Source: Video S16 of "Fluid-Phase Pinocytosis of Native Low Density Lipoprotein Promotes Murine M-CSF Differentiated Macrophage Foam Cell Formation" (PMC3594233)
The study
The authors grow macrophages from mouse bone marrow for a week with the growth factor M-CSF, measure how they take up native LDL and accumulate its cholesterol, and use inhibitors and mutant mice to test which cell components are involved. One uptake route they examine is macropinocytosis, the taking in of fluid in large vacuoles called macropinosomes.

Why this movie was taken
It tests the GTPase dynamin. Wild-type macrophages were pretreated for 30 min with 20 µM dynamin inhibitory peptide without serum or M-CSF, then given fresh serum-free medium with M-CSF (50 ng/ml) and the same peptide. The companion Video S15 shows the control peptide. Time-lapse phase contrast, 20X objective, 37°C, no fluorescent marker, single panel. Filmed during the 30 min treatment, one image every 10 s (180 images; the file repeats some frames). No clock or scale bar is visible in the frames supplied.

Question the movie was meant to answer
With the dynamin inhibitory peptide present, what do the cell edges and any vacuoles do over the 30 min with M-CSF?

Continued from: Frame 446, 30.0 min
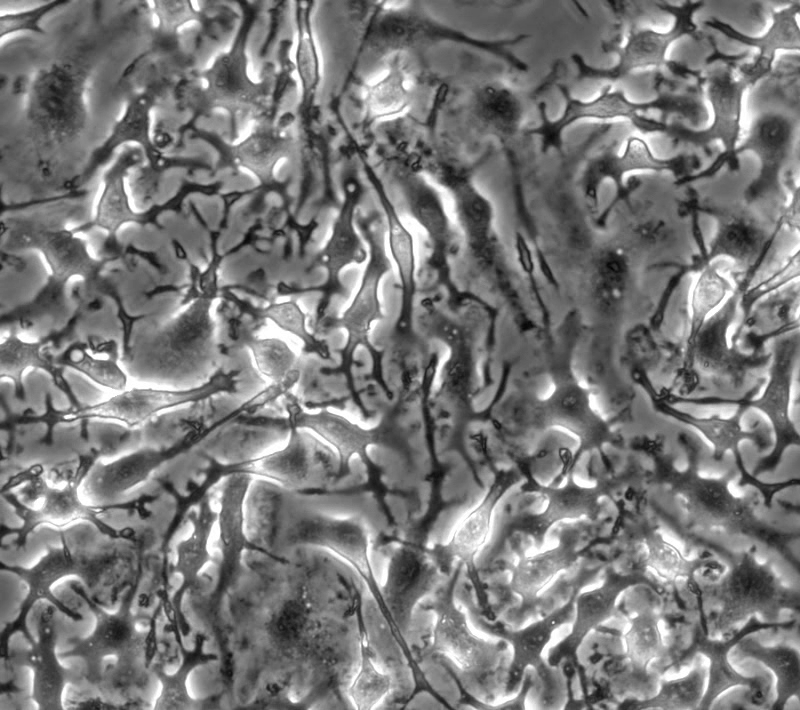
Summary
These mouse macrophages probably use actin to raise membrane ruffles that can fold over and trap medium in macropinosomes. From other work, M-CSF drives this through PI3K and Rac [PMC4310286]; this movie tests neither. Ruffles curled and collapsed at arm tips by 3 minutes and continued to 30. Many folds reopened, but some sealed. From 12 to 14.6 minutes, one ring in a broadly spread cell contracted and moved toward the granular centre. A second broadly spread cell and a cell with a thin sheet gathered clusters by 17.2 minutes. At about 20 minutes two vacuoles beside the latter's dark centre fused into one wider body, which shrank to roughly a quarter of its volume by 25. A narrow cell made one large vacuole at about 21 minutes and another at 24.6, and both shrank. A circular patch of folds closed down at about 25 minutes, before small bright bodies appeared. At 28.3 minutes a last vacuole formed at an arm tip and moved inward. Arms extended, retracted and re-branched throughout, while most cell bodies stayed anchored. Large vacuoles remained scarce in most cells.

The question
With the dynamin peptide present, cell edges keep ruffling for all 30 minutes, and at least some vacuoles form, move inward, fuse and shrink. The movie answers this fairly clearly, although phase contrast cannot prove sealing. The sequences ending at 14.6, 22.2 and 30 minutes are the best evidence. Dynamin's role is answered only partly. Complete loss of macropinocytosis is excluded if these vacuoles are sealed. A reduction is plausible: at 17.2 minutes, by eye, this crowded field holds roughly 30 round vacuoles in a minority of its cells, whereas the much sparser control-peptide field (Video S15) holds roughly 50, many larger, in about half of its cells. A crowded vehicle-control movie (Video S5) is also richer in vacuoles, so crowding alone is an incomplete explanation. But the control peptide field already differs in its first frame, after pretreatment, so this may be an established effect of the peptide or a difference between cultures. Replicates and proof of inhibition would be needed.

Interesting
First, uptake comes in bouts within a cell: folds churn, a cluster or single vacuole follows, then it clears before the next bout. Bouts are moderately certain. They start at different times in different cells, from about 12 to 28 minutes, so tight synchrony with M-CSF addition is unlikely. Counting vacuoles per cell with a fluid dextran, after M-CSF or mock addition, would test it.

Second, new vacuoles fuse with each other and then shrink quickly, so the peptide does not visibly block these later steps. One fusion is nearly certain; how common it is remains unknown. Fusion also means vacuole counts understate closure events. Following two dextran colours given in succession would measure fusion with and without the peptide.

Third, many curled cups reopen while ruffling stays steady. Closure, rather than ruffling, may limit uptake, and dynamin inhibition could worsen this, which would fit few vacuoles with vigorous ruffles. Reopening is moderately certain; the peptide's part is unknown. Imaging a membrane marker with dextran in control peptide, inhibitory peptide and dynamin-knockout cells would give the closure fraction.

